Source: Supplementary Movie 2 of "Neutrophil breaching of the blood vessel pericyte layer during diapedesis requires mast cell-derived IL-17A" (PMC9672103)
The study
The authors inject TNF into the mouse cremaster muscle to cause acute inflammation, film neutrophils crossing the venule wall by confocal intravital microscopy, and test whether perivascular mast cells influence the crossing.

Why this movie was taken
It is part of the basic description in mice that have mast cells. It shows a post-capillary venule of a living, anaesthetised LysM-EGFP-ki;α-SMA-RFPcherry-Tg mouse, from 2 h after TNF (300 ng). Green: neutrophils (bright GFP). Magenta: pericytes and smooth muscle cells (RFP). Dark blue: endothelial junctions (injected anti-CD31). Light blue/cyan: mast cells (injected anti-CD117). The supplement says luminal and interstitial views are shown; the opening label lists no neutrophils. The printed clock runs from 0 to 114 min, with a colour-coded time bar; the frame interval is not given. Scale bar 20 µm. The authors' circles mark sites of transpericyte migration (TPM, passage out through the pericyte layer): yellow, less than 20 µm from a mast cell; white, more than 20 µm.

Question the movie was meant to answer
Where along the venule do neutrophils pass out through the pericyte layer, and does this relate to mast cell position?

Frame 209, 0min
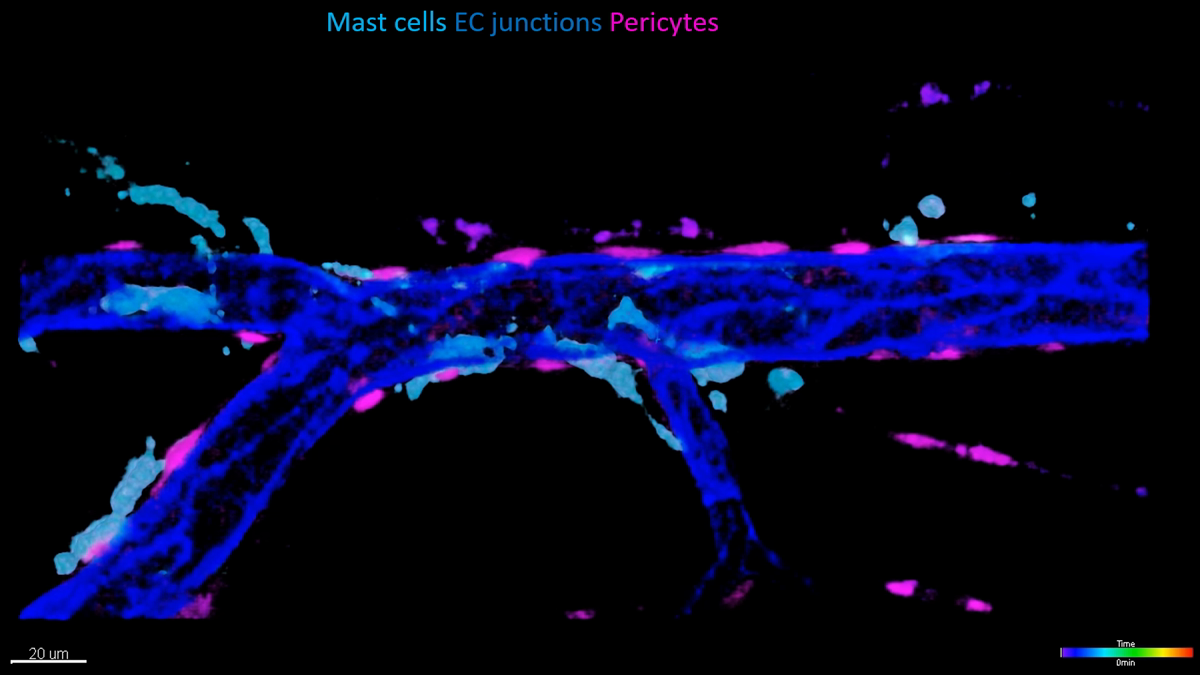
The venule is a post-capillary exit route for neutrophils, with a wall of two cell layers. Inside, endothelial cells form a continuous tube sealed at CD31-bearing junctions; outside, pericytes embrace the tube, sharing a basement membrane with it. In inflamed venules generally, TNF makes the endothelium display adhesion molecules and chemokines, so neutrophils stick, crawl, squeeze mostly between endothelial cells, then crawl beneath the pericytes until they find a gap to leave through. Mast cells, resident sentinels loaded with preformed mediators, lie in the surrounding tissue. The experiment asks whether their position biases where that last step happens.

Two hours after TNF, CD31 outlines an apparently continuous trunk, roughly 25 µm wide, joined by a wide branch and a narrow one. RFP shows pericytes as separate bodies along the wall's edges, though weak signal or the rendering may hide thin processes, so these spaces are not proven gaps. CD117-positive mast cells are unevenly spread: several hug the trunk between the two branches, others lie along the wide branch and the trunk beyond it, while much of the opposite stretch has few. The wall therefore offers both mast cell-near and mast cell-poor regions. Neutrophils are not displayed here, so their absence says nothing about recruitment, which has probably begun.

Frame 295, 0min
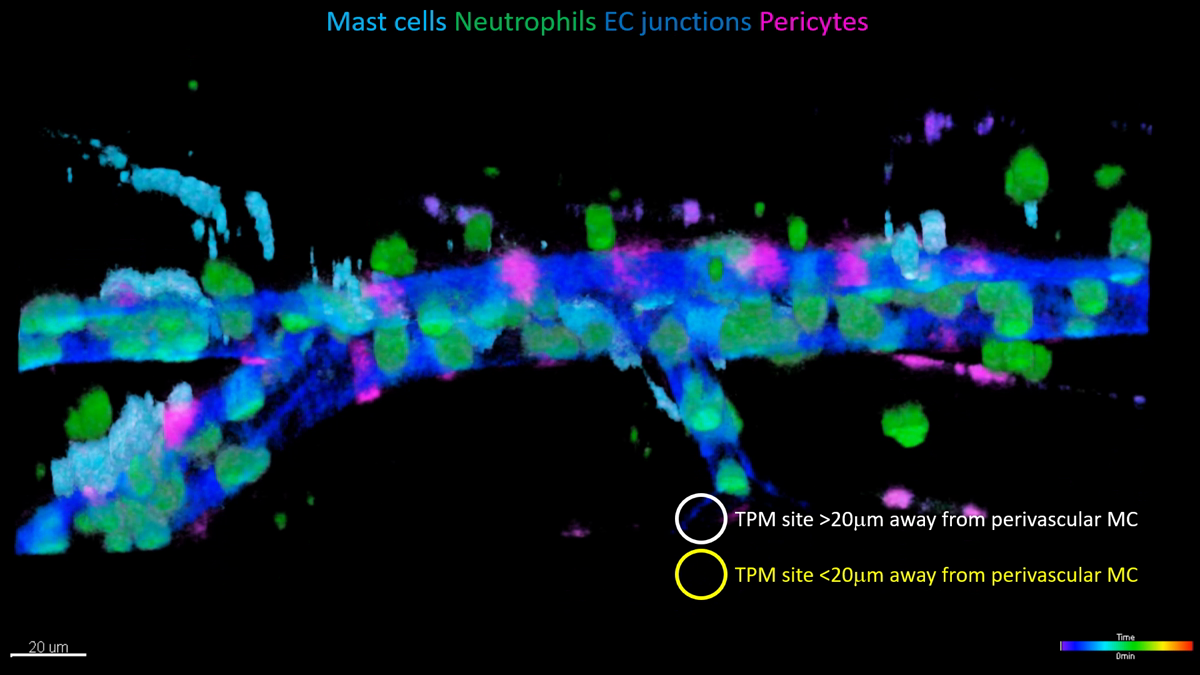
Recruitment is already well under way two hours after TNF. Adding the neutrophil channel fills the same moment (the clock still reads 0 min) with GFP-bright cells, so they did not arrive during this interval. Most lie within the CD31 outline. Cells carried freely by the blood would move too fast to be imaged as intact bodies about 10 µm wide, so these are probably held on the endothelium by integrins binding ICAM-1, or are already within the wall. Others lie clear of the vessel, in the tissue, and probably left earlier by routes not recorded here.

Neutrophils crowd beside mast cells in the trunk's end and the wide branch, but also line the mast cell-poor trunk, so intravascular accumulation alone does not require a neighbouring mast cell. Where they cross the pericytes remains open, as the circles are only a key. Tilting the view shows pericytes spreading across the wall, so their earlier narrow profiles understated their coverage.

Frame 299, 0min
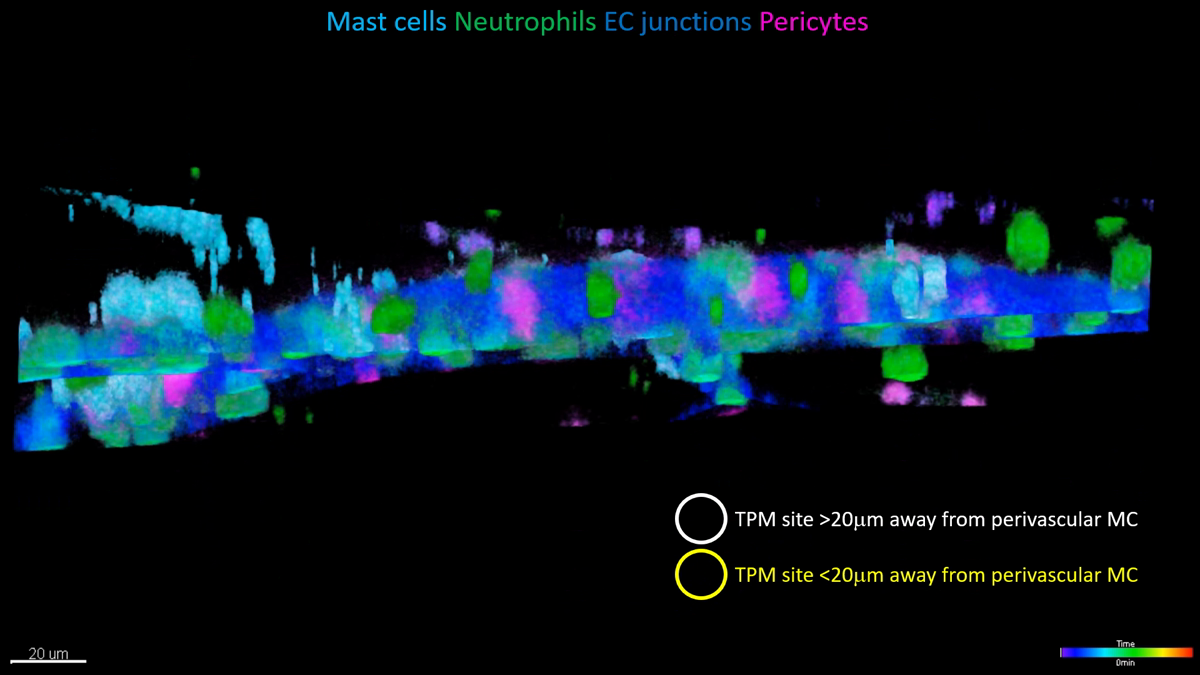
No cell has moved: the clock still reads 0 min and the venule is only being turned from its luminal side toward its outer face. The turn helps place cells relative to the wall. Many neutrophils look muted by overlying CD31 signal, as expected for cells inside the endothelial tube, while several unobscured GFP-bright cells now lie in front of the trunk at the level of the pericytes or beyond. These have probably already crossed the endothelium, but overlap alone cannot separate cells beneath pericytes from cells in the tissue.

Mast cells are confirmed as perivascular neighbours, with the pair at the far trunk now in front of its outer face. The wide branch's mast cells look closer to the trunk only through foreshortening, so the 20 µm criterion needs distances in depth. The flat neutrophil faces along the trunk's lower edge probably reflect a cut rendering, not spreading on endothelium.

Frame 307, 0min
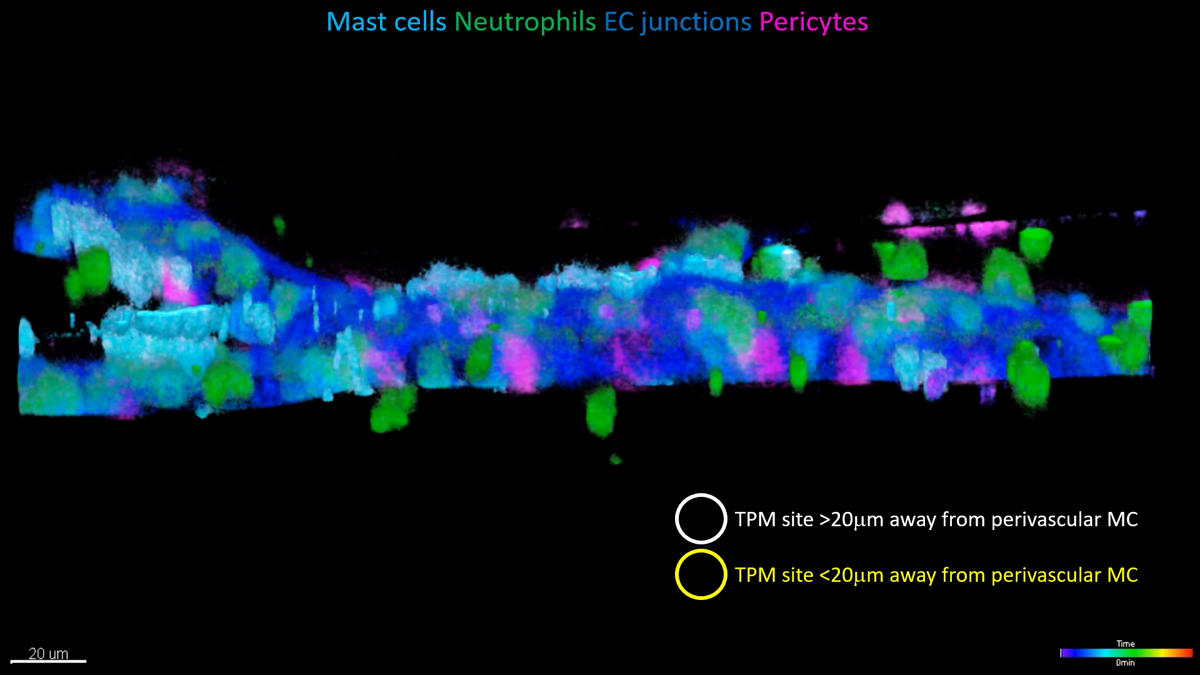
The venule and its leukocytes are still held at 0 min, and the view has now swung past edge-on to the vessel's outer face, so neutrophils changed position only in projection. The turn settles part of what overlap left open. Two GFP-bright neutrophils that lay over the trunk now separate from its outline and sit beyond the CD31 and RFP layers. They are therefore in the tissue and have probably completed both crossings. Several smaller bright profiles stay level with the pericytes, so they may still be between the two layers or just outside them.

One escaped cell lies near a mast cell, while the other has none obvious close by. Neither position reveals an exit site, because neutrophils can crawl on after leaving. The outer view also seems to show mast cells filling the fork between trunk and wide branch, with a neutrophil among them. This steep view stacks cells that may lie along different vessels, so it does not show that the mast cells form one cluster serving both.

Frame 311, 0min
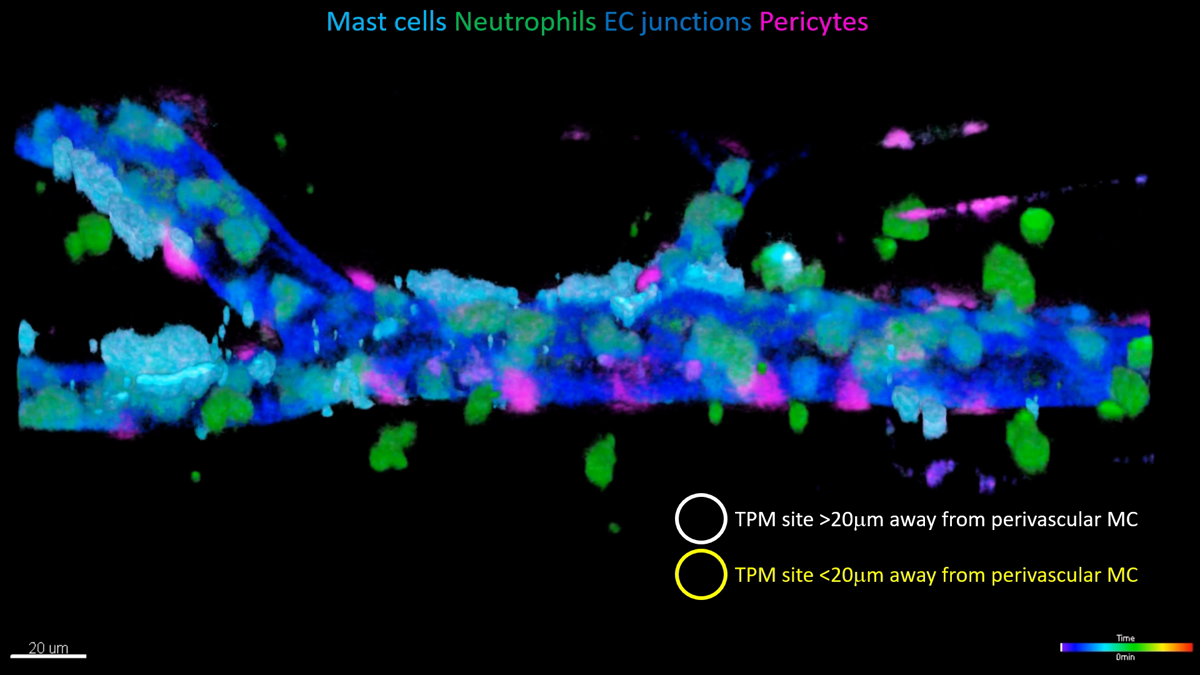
The inflamed venule is still at 0 min and no leukocyte has moved, but the more face-on outer view shows how the mast cells are arranged. Those stacked together in the fork now separate into a row along the wide branch's inner edge and a broad mass against the trunk, with open tissue between. A slender, brighter strand crosses the broad mass and may be a second cell lying over it. Each group therefore lies against its own vessel, so mediators it released would probably be most concentrated at that adjacent wall.

A bright, unobscured neutrophil sits in the tissue beside the branch's row, whereas one on the trunk's opposite side lies well over 20 µm from any visible mast cell. Projection can only shorten distances, so that separation is real, though its exit point remains unknown. The narrow branch holds muted neutrophils almost as wide as itself, probably within its lumen or wall, so accumulation extends into this small tributary too.

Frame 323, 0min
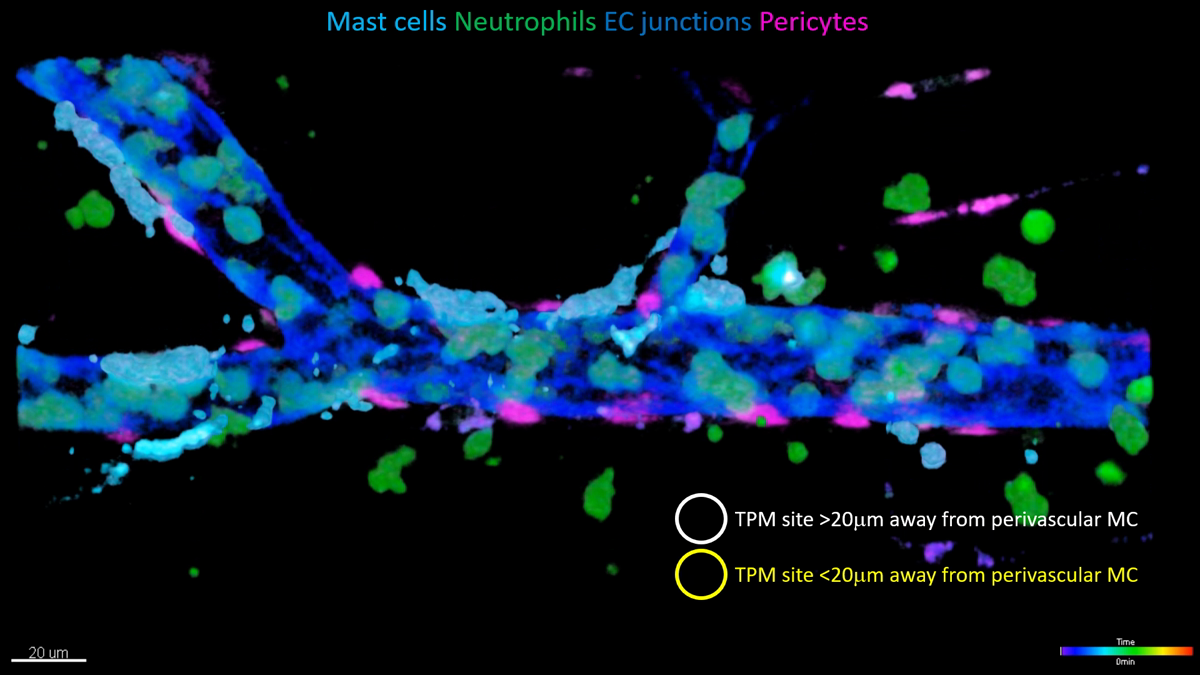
The venule is still held at 0 min, so no neutrophil has migrated; the turning view only separates cells lying at different depths. The mass against the trunk's end resolves into at least two CD117-positive bodies: a broad one stays along the fork-side wall, while a slender, brighter one shifts across the trunk to its opposite edge, so it lies farther out from the vessel. That trunk segment could therefore receive mediators from more than one side, though no release is shown.

A bright neutrophil beside the slender mast cell shifts less, placing it nearer the venule wall, perhaps beneath or just outside pericytes. RFP-positive pericytes now hug the trunk's edges and the muted neutrophils stay within the CD31 outline, supporting their luminal or intramural position. More mast cells line the trunk between the two branches and flank the narrow branch's base, making these wall stretches clear mast cell-near candidates for exit.

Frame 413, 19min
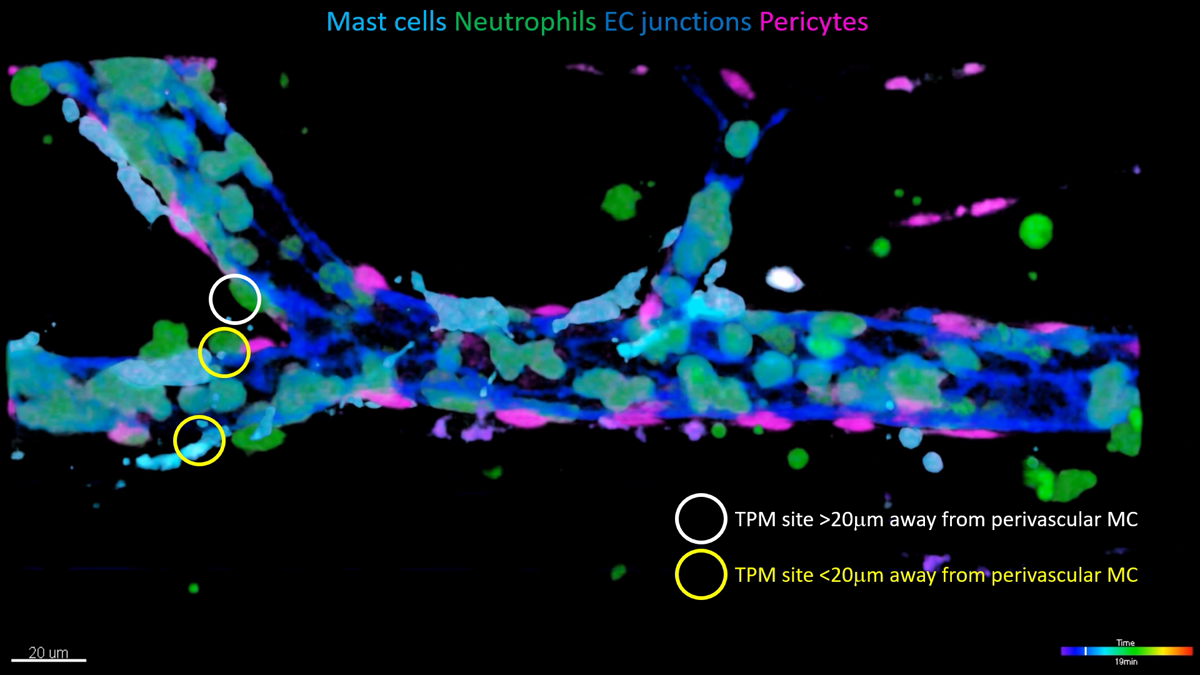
Neutrophils are now completing transpericyte migration, and the authors' first three sites cluster around the fork between trunk and wide branch. The neutrophil beside the slender mast cell shows the approach best. Over about 12 min it creeps some 13 µm along the wall toward that mast cell's tip, becoming muted like the cells beneath CD31. It then bulges out at the tip at 13–14 min and glides back along the outer face. This fits crawling beneath the endothelium toward a perivascular mast cell, although one track cannot show that the cell was attracted.

By about 16 min two others follow. One squeezes out by the end of the broad mast cell, next to a pericyte; one appears to follow the branch's inner edge before bulging out beyond a pericyte, as expected of a cell searching for a gap.

Two exits are mast cell-near and one is not, so proximity is not required, and three events show no bias yet. Mast cells barely move, consistent with fixed local sources, though no mediator is visible. Neutrophils pack more densely into the branch, so local supply may also favour exit here. One already-extravasated neutrophil crawls across the fork to the broad mast cell, showing why tissue position cannot substitute for an observed crossing.

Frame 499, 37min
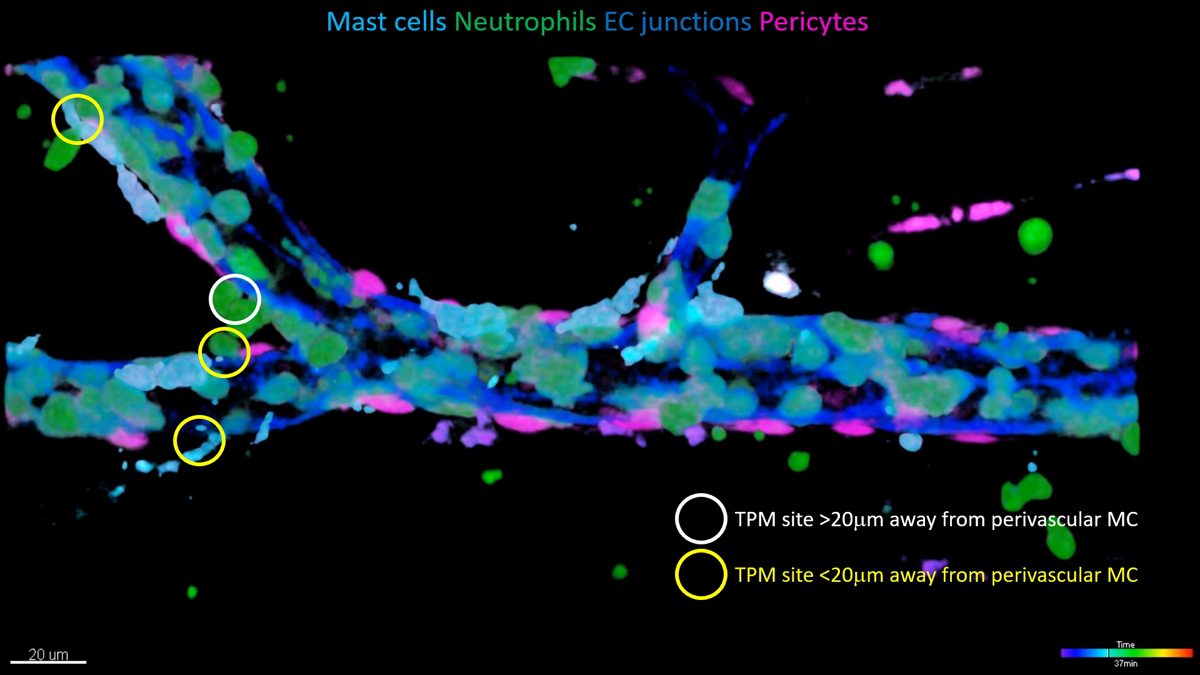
Neutrophils keep leaving around the fork, and one opens a fourth marked exit farther up the wide branch's inner edge. It bulges past the row of mast cells at about 34 min and is largely outside by 37 min, so the pericyte crossing itself takes only minutes. The marked tally is now three mast cell-near sites to one distant, suggestive but too small to show bias, especially as neutrophils crowd this branch.

At the mast cell-distant site, GFP-bright cells persist or are replaced, so this gap may be reused. Having reached the broad mast cell, the escaped fork neutrophil crawls on along it and by about 29 min is indistinguishable from the cells at this site. Tissue neutrophils can therefore return to the outer wall, though re-entry is not shown. Another tissue neutrophil crawls away from the trunk at roughly 2 µm/min, showing active interstitial migration.

Mast cells hold position. The slender one's CD117 signal thins and fragments, losing more than a third of its area since 0 min, but the broad one has lost over a quarter too. A shared decline suggests bleaching, loss of label or a depth shift at least as much as degranulation.

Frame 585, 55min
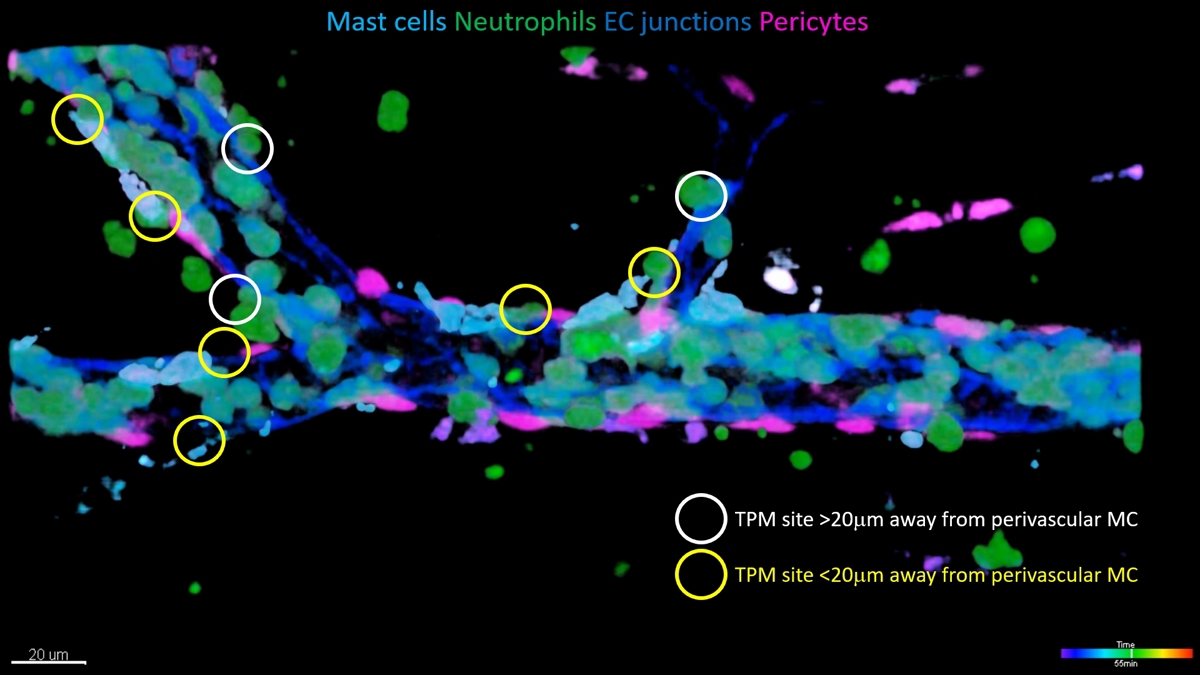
Neutrophil exit now spreads beyond the fork: five more marked sites bring the tally to six mast cell-near and three distant. Near sites open at the end of the wide branch's mast cell row, on the trunk between the branches, and at the narrow branch's base; distant ones open on the wide branch's outer edge and up the narrow branch. The trunk past the narrow branch stays packed with neutrophils yet has no marked exit, so crowding alone, which I offered as an explanation, does not set exit sites. Local mast cell signals could, but so could differences in pericyte gaps or basement membrane.

Exit pace varies in both settings. At the mast cell-distant fork site a neutrophil pulls clear by about 47 min and glides along the pericyte into the tissue. Beside the mast cell row another emerges at about 49 min and is free by 53 min. The outer-edge cell instead bulges for about 10 min before shrinking to a small profile, and the narrow-branch cell still clings to the wall. CD117 signal between the branches has become patchier, compatible with degranulation, but overlying neutrophils or bleaching could also explain it.

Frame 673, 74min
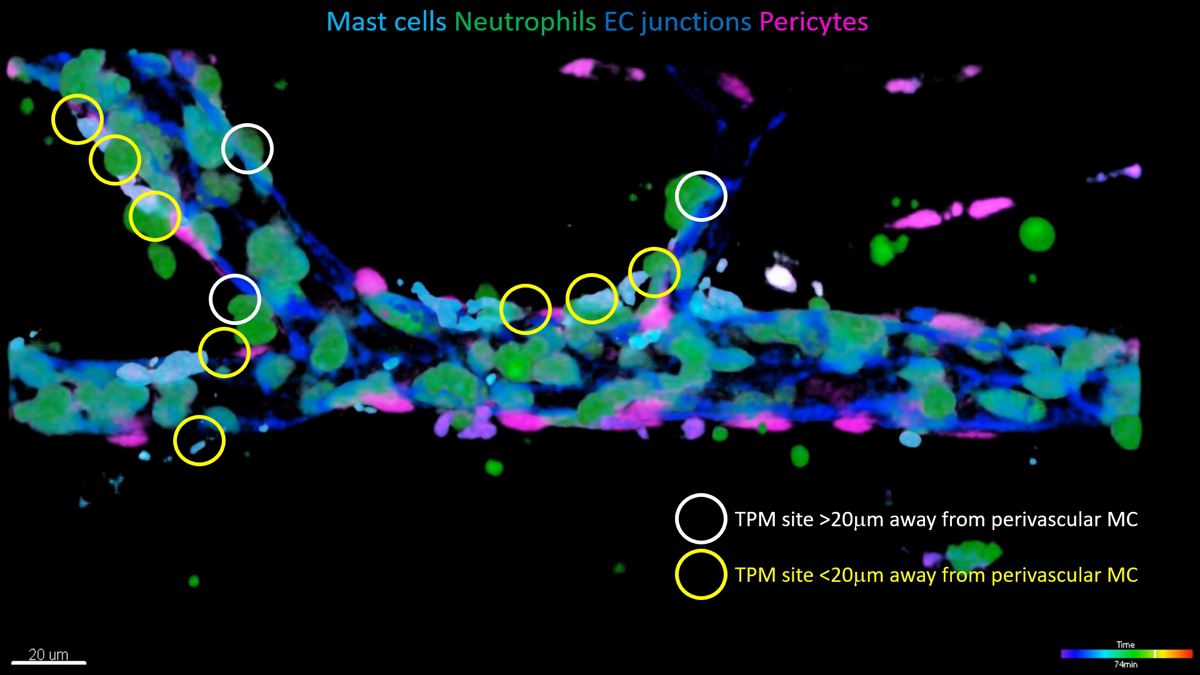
Neutrophils now leave mainly through stretches of wall already bordered by mast cells: both new sites are mast cell-near, making eight near and three distant. One opens along the mast cell between the two branches, followed minutes later by one midway along the wide branch's mast cell row. Both fill gaps between earlier exits, so the sites form local runs. The trunk past the narrow branch still has no marked site.

The lower end of the row is a busy portal, but traffic runs both ways. The neutrophil that escaped there crawls back and merges with the site at about 61–62 min. From about 72 min a neutrophil, perhaps the same one, bulges out again and lies free by 74 min while another still fills the site. A persistent pericyte gap, weakened matrix or a lasting local cue could hold cells here. The narrow-branch site stays occupied about 30 min after it was marked, so clearing the pericytes does not ensure prompt departure.

At 74 min intravascular neutrophils are sparser only along the trunk past the narrow branch, and denser at the trunk's end. At 73 min the imaged depth shifts and a distal part of the slender mast cell briefly reappears. Some of its missing signal was therefore out of view, and the density change is probably patchy traffic or depth, not depletion.

